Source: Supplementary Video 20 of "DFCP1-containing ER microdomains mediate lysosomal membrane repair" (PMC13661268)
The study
The authors damage lysosomes in cultured human cells, mostly with the compound LLOMe, which injures lysosome membranes, and test how the ER-associated ATPase DFCP1 behaves and whether it matters for the lysosomes afterwards.

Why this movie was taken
It compares two U2OS lines made from DFCP1-knockout cells. Left panel: cells stably expressing full-length mEGFP-DFCP1. Right panel: cells expressing mEGFP-DFCP1ΔER (labelled 'mEGFP-DFCP1noER'), which lacks the ER-targeting region. Only the LysoTracker Deep Red channel is labelled, shown in inverted grey (dark = signal). This dye accumulates in acidic compartments such as intact lysosomes; a leaking lysosome loses it. Cells were loaded with 75 nM dye for 30 min before 250 µM LLOMe was added; the exact frame of addition is not certain from the caption. Live imaging on a Nikon Crest spinning-disk microscope, one image per minute for 2 h; printed clock 0 to 120 min. Scale bar 5 µm.

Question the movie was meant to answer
How does LysoTracker signal change over time after LLOMe, and does it differ between cells with full-length DFCP1 and cells with DFCP1 lacking its ER-targeting region?

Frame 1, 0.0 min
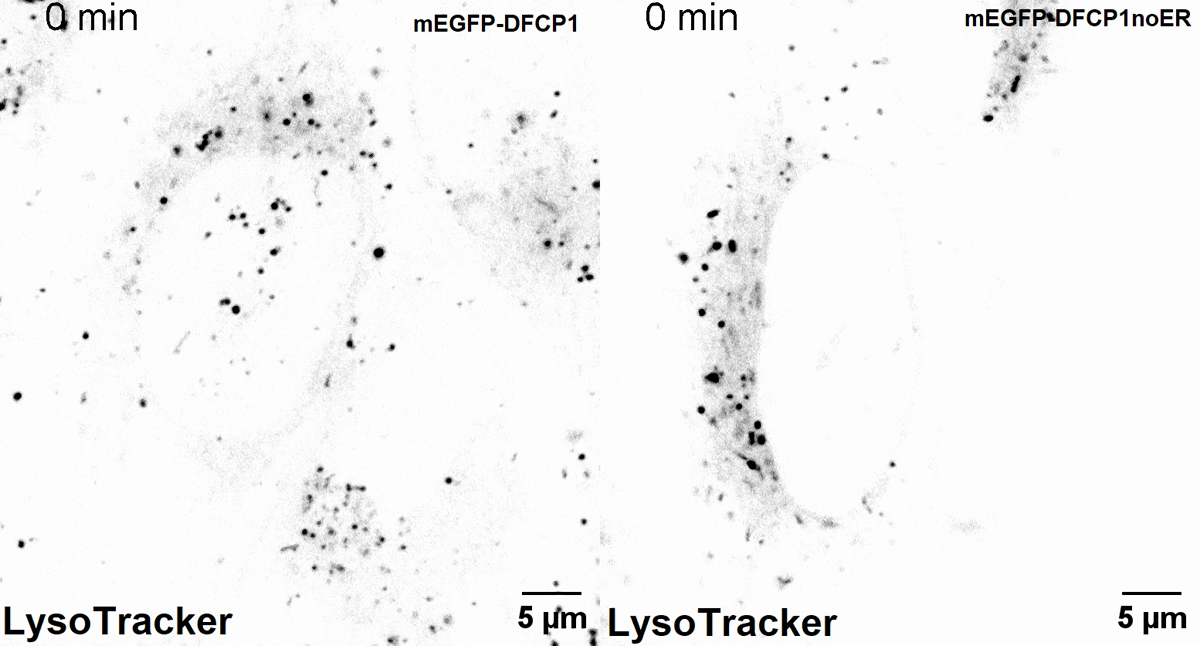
Lysosomes in both U2OS lines are holding acid at this point, so most have probably not yet been broken open. A lysosome's V-ATPase pumps protons into its lumen, and LysoTracker, a weak base, becomes protonated and trapped there. The dye therefore reports a pH gradient that only a sealed membrane can keep. In other work, lysosomal cathepsin C converts LLOMe into membrane-disrupting polymers, and protons leak out within minutes. Cells then reseal lysosomes using ESCRT proteins and lipid delivered at ER contacts, or remove them by lysophagy. DFCP1 binds PI3P through its FYVE domains and normally associates with the ER, so the ΔER mutant asks whether that attachment matters for keeping or regaining acidity.

In the full-length DFCP1 panel, several cells carry compact, strongly loaded lysosomes beside the nucleus, with others probably lying above or below it. In the ΔER panel, the main cell gathers its lysosomes along one side of its nucleus, and part of a second cell is visible. The faint perinuclear haze and short threads are probably weak dye retention in other membranes, perhaps mitochondria. With so few cells, differing in number and layout, each panel is best compared with its own start. Whether LLOMe is already present cannot be told from this frame.

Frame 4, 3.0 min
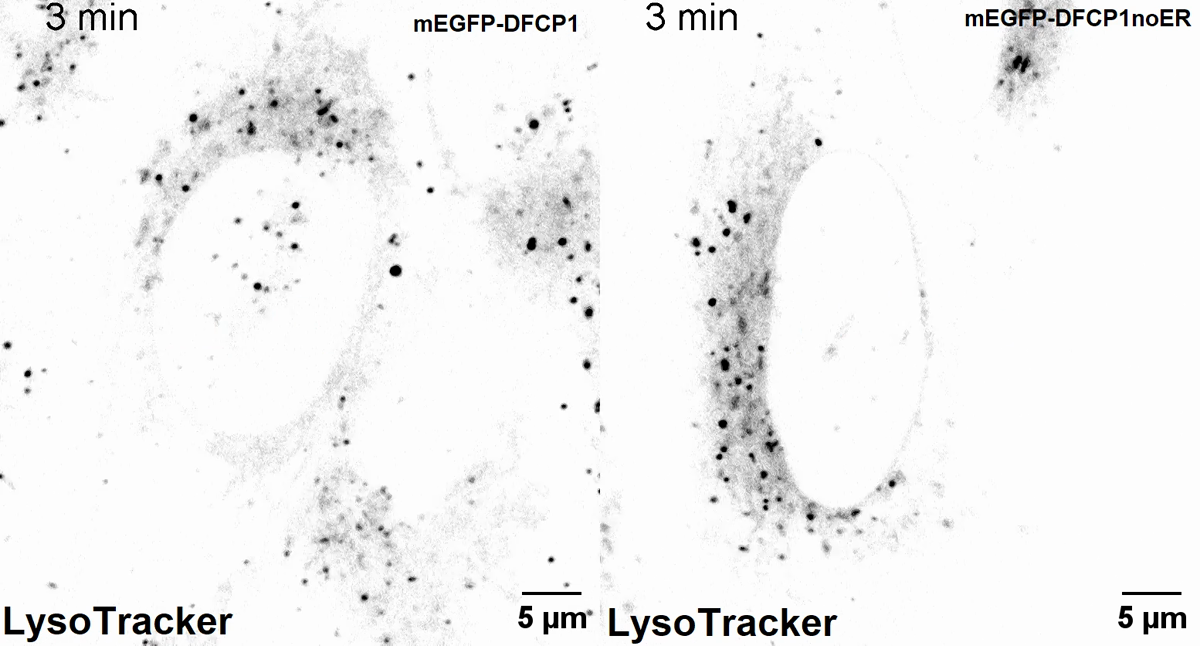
Lysosomes in both lines still hold acid, and little here points to leakage: the main ΔER cell has slightly more strongly loaded lysosomes than at the start, and the main full-length DFCP1 cell keeps most of its own. What changes is dye outside them. The haze in the perinuclear cytoplasm deepens minute by minute, by about two thirds beside the nucleus of the main ΔER cell and by about a third across the full-length panel. LysoTracker is probably still equilibrating into other membranes, perhaps mitochondria. The same early haze appears in the authors' companion recording of wild-type and DFCP1-knockout U2OS cells, before LLOMe is marked there, so it belongs to neither line in particular. A small focus shift, suggested by the sharper nuclear outlines, could add to it.

The cluster in the lower full-length cell has become fainter, but lysosomes change position between minutes, as expected for organelles carried along microtubules, so a missing one has not necessarily lost its acid. The stronger haze in one ΔER cell is not evidence of a DFCP1-dependent difference.

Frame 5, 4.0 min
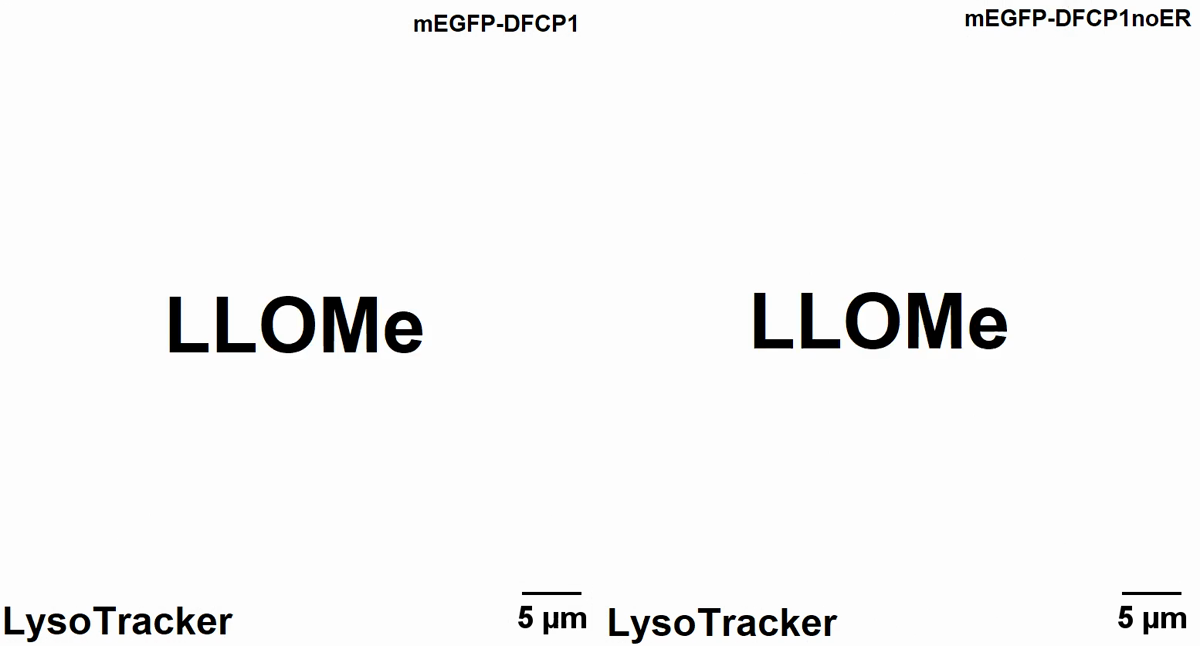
LLOMe reaches both U2OS lines at about this point: a title card naming the drug replaces the cells, so the blank field says nothing about lysosomal acidity. The frames up to 3 min are therefore most likely the untreated baseline, in which lysosomes of both lines held LysoTracker as compact, strongly loaded organelles while some dye was still settling into other membranes.

What should follow, from other work, is a lag of a minute or so to several minutes while LLOMe enters by endocytosis and cathepsin C joins it into membrane-damaging polymers inside the lysosome; in fibroblasts, LysoTracker loss began within a minute (PMC7224388). Because that step needs an active lysosomal protease, well-acidified lysosomes are probably the most exposed. Loss of dye from the puncta would report proton leak, and its return would report resealing and re-acidification. Each line's own 3 min image is the reference for both.

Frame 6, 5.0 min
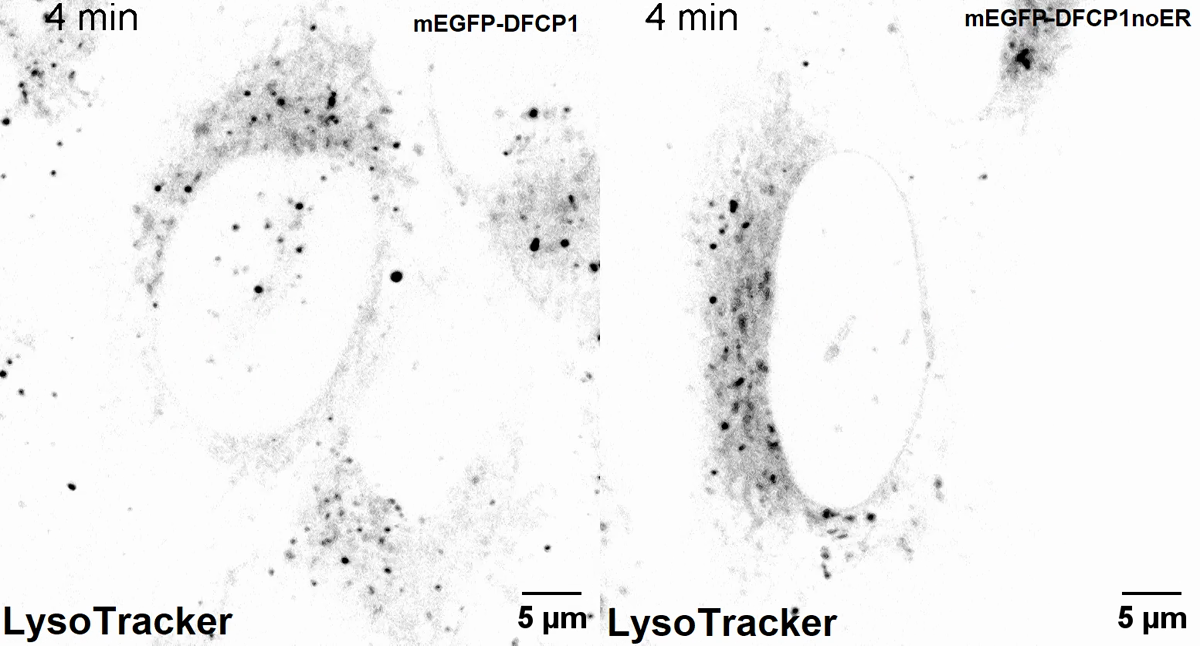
Most visible lysosomes in both lines still hold acid in the first image after the LLOMe card, but the strongest dye loads are already thinning in the ΔER cell. The printed clock reads 4 min: the card took up a frame, not a minute of imaging, so this is probably within a minute or so of drug addition. In the full-length DFCP1 cells, compact, strongly loaded lysosomes remain around and over the nucleus, only slightly reduced. The main ΔER cell keeps dark lysosomes along one side of the nucleus and at its lower pole, nearly as many as at 3 min, yet the area filled by the very darkest signal has roughly halved.

That could be the first proton leak, since in fibroblasts LysoTracker loss began within a minute of LLOMe (PMC7224388). One image cannot exclude movement or a slight focus change, and fainter, blurred bodies in the ΔER cell could also be less acidic endosomes. The perinuclear haze was already deepening before the card, so it is not evidence of damage. No DFCP1-dependent difference can be claimed yet.

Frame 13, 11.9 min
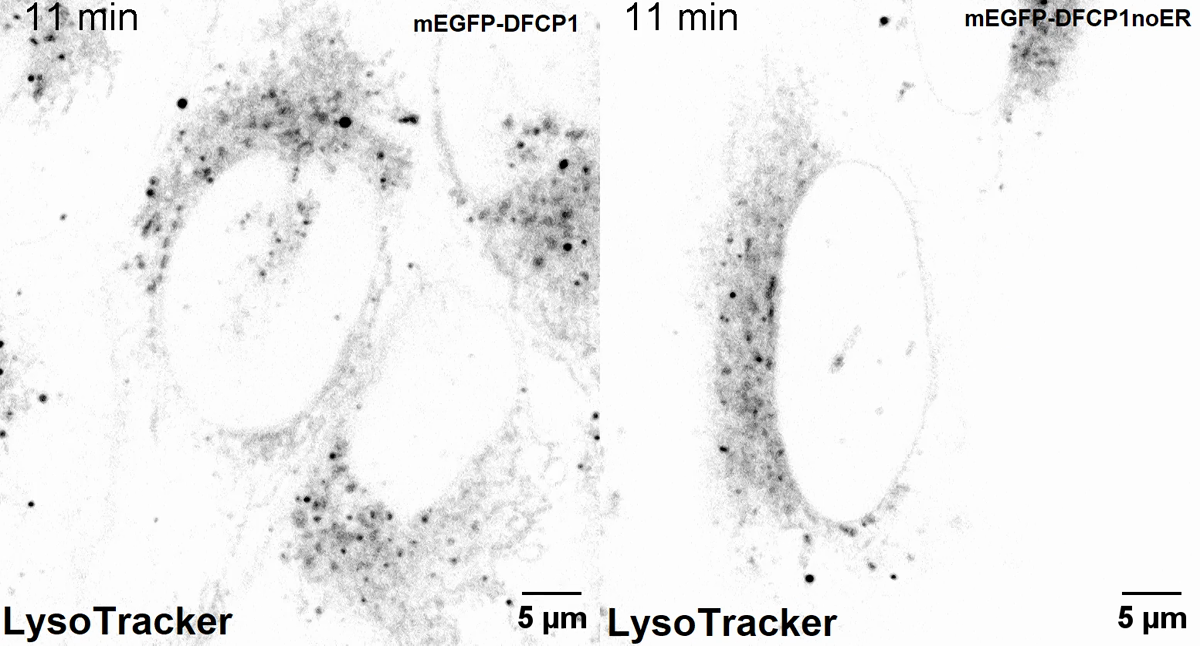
Lysosomes in both lines are probably leaking protons, unevenly and more strongly in the ΔER cell. Since 4 min the main ΔER cell has lost about two thirds of its most strongly loaded signal, and fewer than half of its dark lysosomes remain distinct; the neighbouring ΔER cell loses its compact dark cluster. In the full-length DFCP1 cells the strongest signal falls by only about a third, mainly in lysosomes over the main nucleus, and many weakly loaded bodies and some very dark ones persist. This spread would fit lysosomes differing in LLOMe uptake or cathepsin C activity.

Around the full-length nuclei, haze and fine threads strengthen steadily, roughly doubling in the lower and right-hand cells. Dye released from leaking lysosomes may be collecting in other membranes, probably mitochondria, though haze was already rising before LLOMe. In the ΔER cell the haze peaks at about 6 to 7 min and then pales, so freed dye there is not retained for long. Loss of strong puncta is clearer in ΔER, but so few cells cannot establish a DFCP1 effect. Neither line shows clear recovery.

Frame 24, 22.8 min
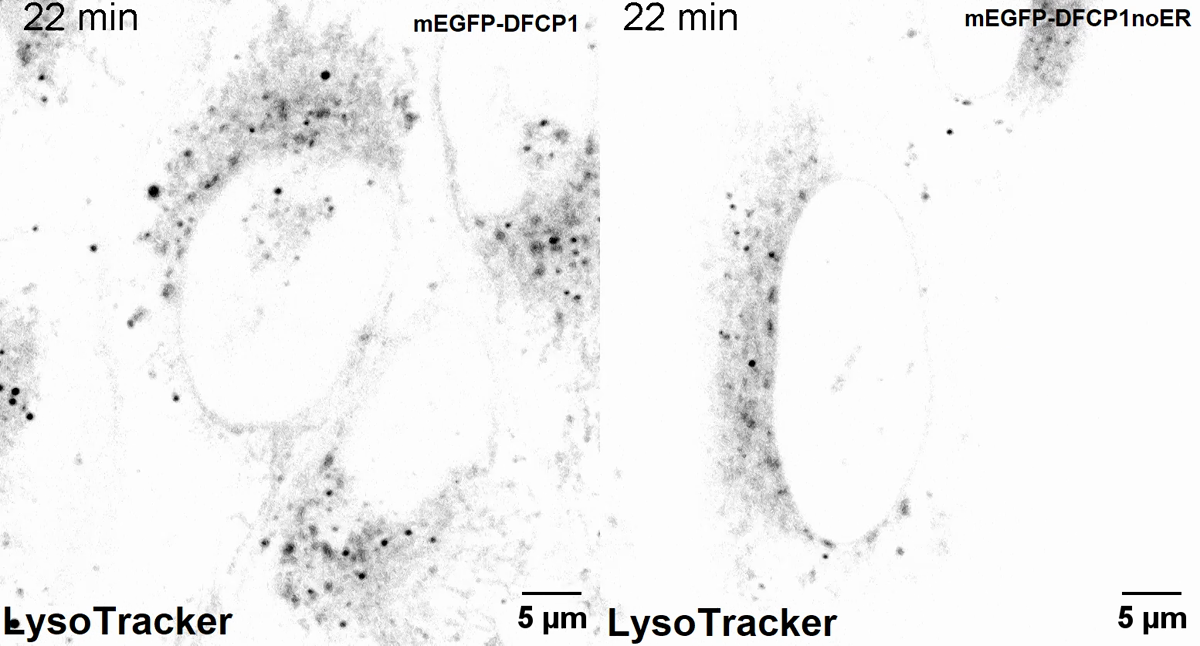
The two lines now diverge: lysosomes in the ΔER cell keep losing acid, whereas those in the full-length DFCP1 cells settle into a partial, slowly declining state about 18 min after LLOMe. In the main ΔER cell, strongly loaded lysosomes drop by about half again since 11 min, to roughly a seventh of their pre-LLOMe area, leaving scattered, mostly small ones along the nucleus. Leak there still outruns any repair. In the full-length cells, compact, strongly loaded lysosomes persist among weaker ones around the nuclei, and the panel as a whole keeps about two thirds of its starting dark area; the main cell thins more than its neighbours. Some lysosomes have therefore escaped injury, or damage and repair are roughly balanced. A few look darker around 17 to 18 min in the right-hand neighbour, but this does not last, so movement through the focal plane may explain it.

The diffuse haze, which peaked at about 12 min in the full-length cells, now pales in both lines. Freed dye is not steadily building up in other membranes; washout, bleaching or focus could contribute.

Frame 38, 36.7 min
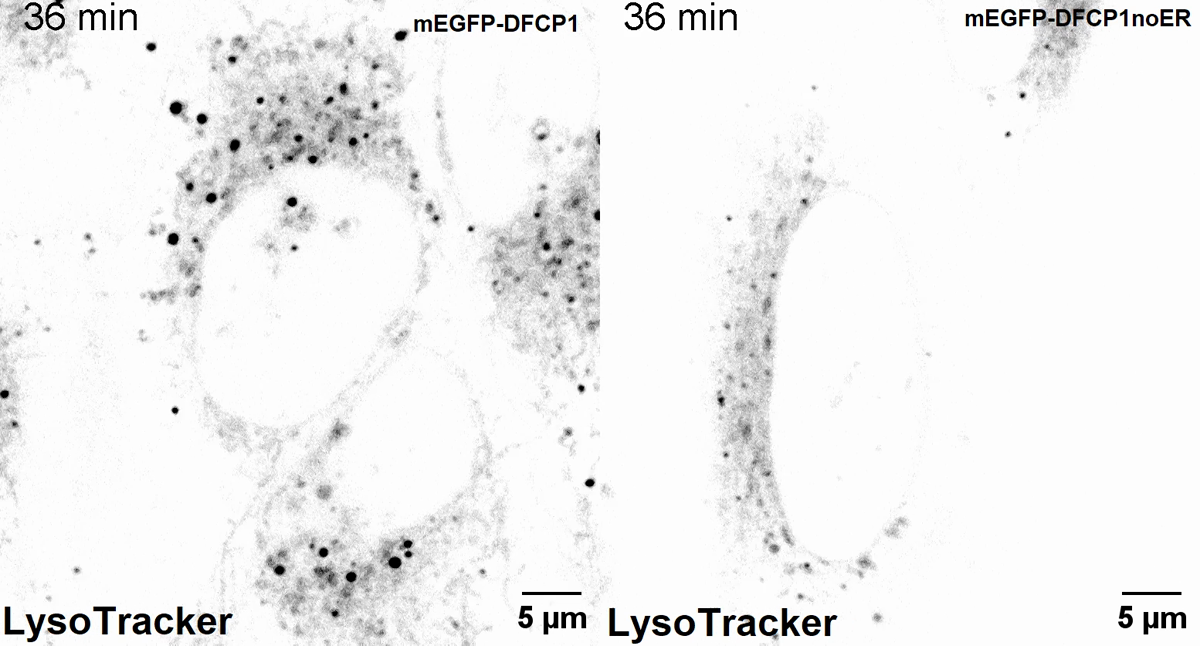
Some lysosomes in the full-length DFCP1 cells now regain acid, the first sustained sign of recovery, beginning a little over 20 min after LLOMe. Around the main nucleus, strongly loaded bodies multiply and darken from about 25 min, and by 36 min their summed area exceeds the pre-LLOMe level. The lower cell gains a similar group from about 29 min. Because this builds over several minutes in two cells, a brief focus shift is an unlikely cause. Resealed membranes would let the V-ATPase rebuild the proton gradient and trap dye again.

Many of these bodies are larger and rounder than the puncta at 22 min: the biggest in the main cell go from about 0.6 to 0.9 µm across. Lysosomes have probably swollen or fused, although intense loading also makes them look bigger. Recovery is uneven: the right-hand neighbour changes little, and the cell at the left edge shows fewer strong puncta.

The main ΔER cell goes the other way. Its strongly loaded lysosomes reach a minimum near 29 min, when almost none remain, and stay sparse while its haze pales. This fits a need for ER-targeted DFCP1 in recovery, but one main cell cannot establish it.

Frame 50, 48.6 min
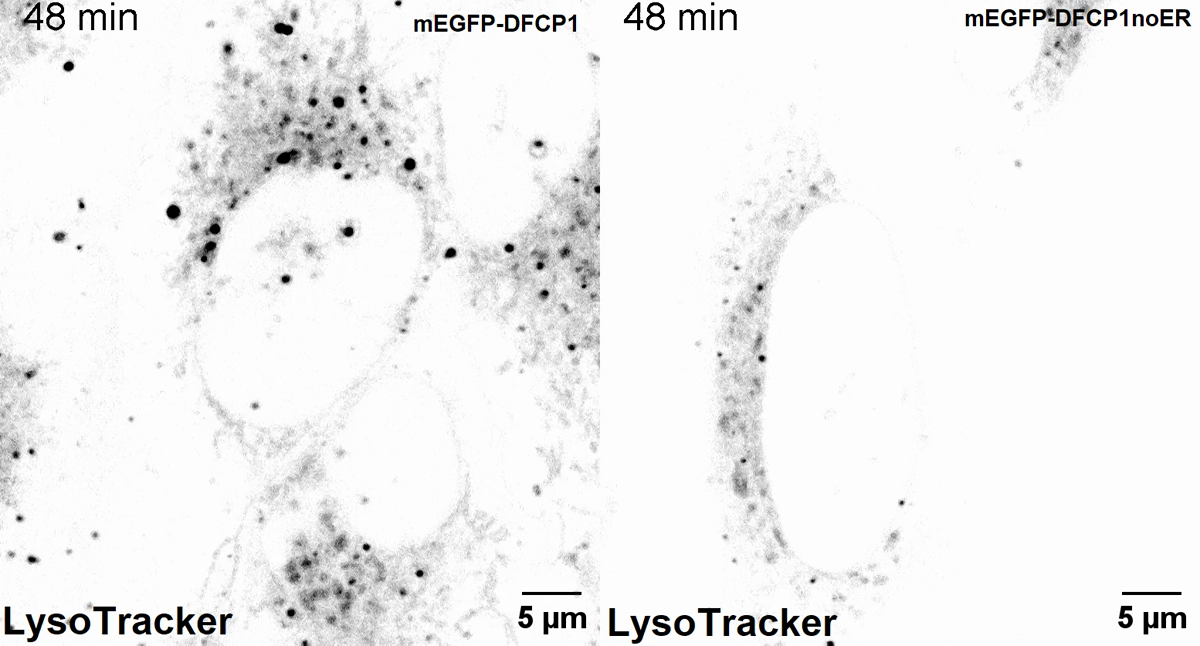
Lysosomes in the full-length DFCP1 cells hold on to the acid they regained, but recovery now looks more like a plateau with turnover than a steady climb. The main cell keeps large, strongly loaded lysosomes around its nucleus throughout, while intermediate bodies above the nucleus deepen somewhat from about 44 min, probably lysosomes at different stages of re-acidification. The right-hand neighbour, which lagged earlier, now shows a few more strong bodies. In the lower cell, the largest dark lysosomes give way to smaller, moderately loaded ones after about 40 min. They may have moved out of the focal plane or leaked again, so my earlier reading of sustained recovery is less secure there.

Large bodies meet and separate between images, so fusion is possible but not shown.

The main ΔER cell still has only small, sparse dark lysosomes, with a few appearing briefly along the nucleus. Its failure to rebuild a strong population some 44 min after LLOMe strengthens the contrast, though low starting load or continuing leak could also contribute.

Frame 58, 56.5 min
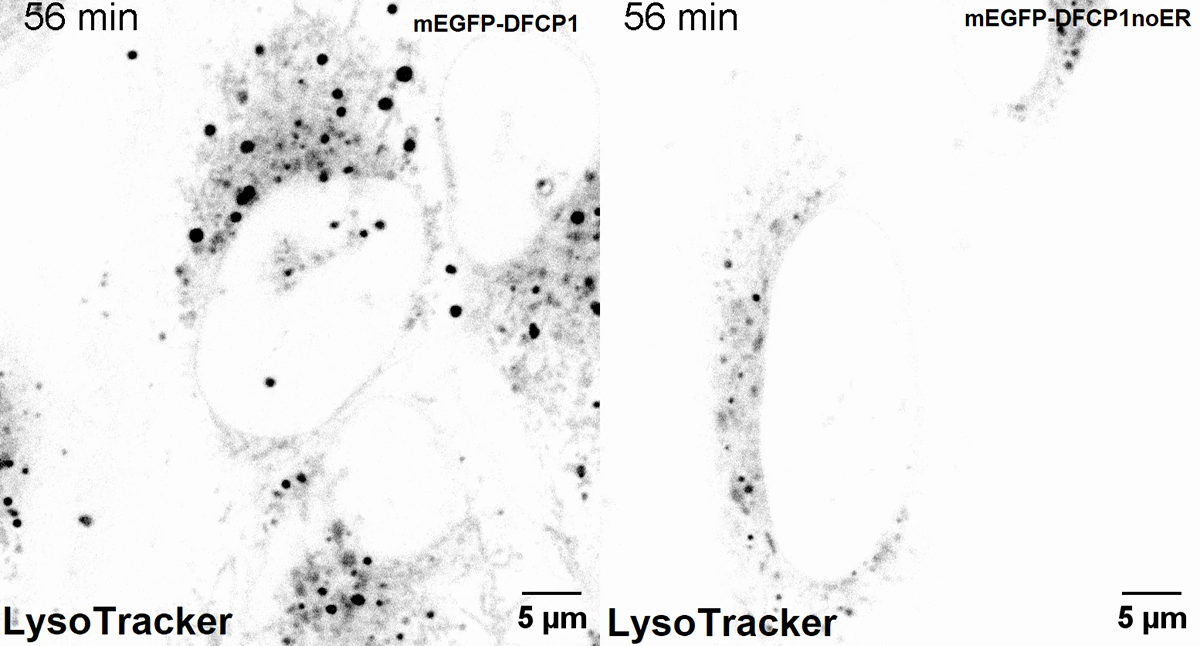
Lysosomes in the full-length DFCP1 cells resume re-acidifying, so the plateau I described at 48 min was probably a pause. The main cell keeps its large, strongly loaded lysosomes and gains more, most clearly at 55 to 56 min along the upper nuclear edge and farther out in the cytoplasm. The lower cell rebuilds a compact dark group from about 52 min, which makes lasting re-leakage there less likely. The right-hand neighbour also shows larger dark bodies by the end. Resealed lysosomes are probably restoring their proton gradient at different times. Several large ones touch beside the main nucleus, where fusion could concentrate dye into fewer, bigger bodies, but no merger can be followed.

The main ΔER cell changes little, with a few small puncta slightly darker near its lower nuclear edge. The second ΔER cell, only partly in view, shows several darker lysosomes by 55 to 56 min, so limited re-acidification without ER targeting is possible, though refocusing could produce this. The mutant appears weaker in recovery rather than clearly unable to recover.

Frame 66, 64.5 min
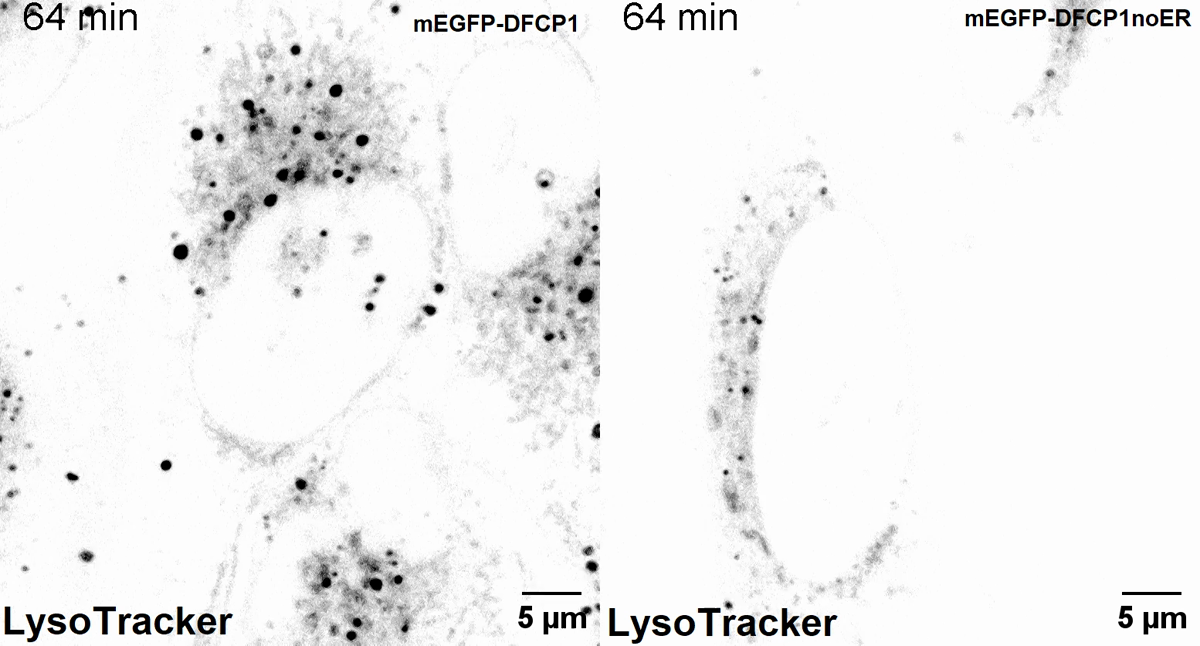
Lysosomes in the full-length DFCP1 cells now mostly maintain their recovered acidity rather than gaining much more. An hour after LLOMe, the main cell keeps a similar set of large, round, strongly loaded lysosomes above its nucleus and along the nuclear edge. Holding the dye this long suggests membranes tight enough for V-ATPase pumping to outpace any leak. The lower cell also keeps its dark group, supporting recovery there. These lysosomes still travel, some out to the cell margins, so transport persists. The pair touching at the main nuclear edge at 56 to 57 min has separated by 59 min, so contact there was not fusion; their large size could instead reflect swelling.

The main ΔER cell still has only small, scattered dark lysosomes, with no lasting increase. The second ΔER cell has fewer dark lysosomes by 64 min, so the limited re-acidification I suggested at 56 min was not sustained in view, although movement out of this thin strip could explain the loss.

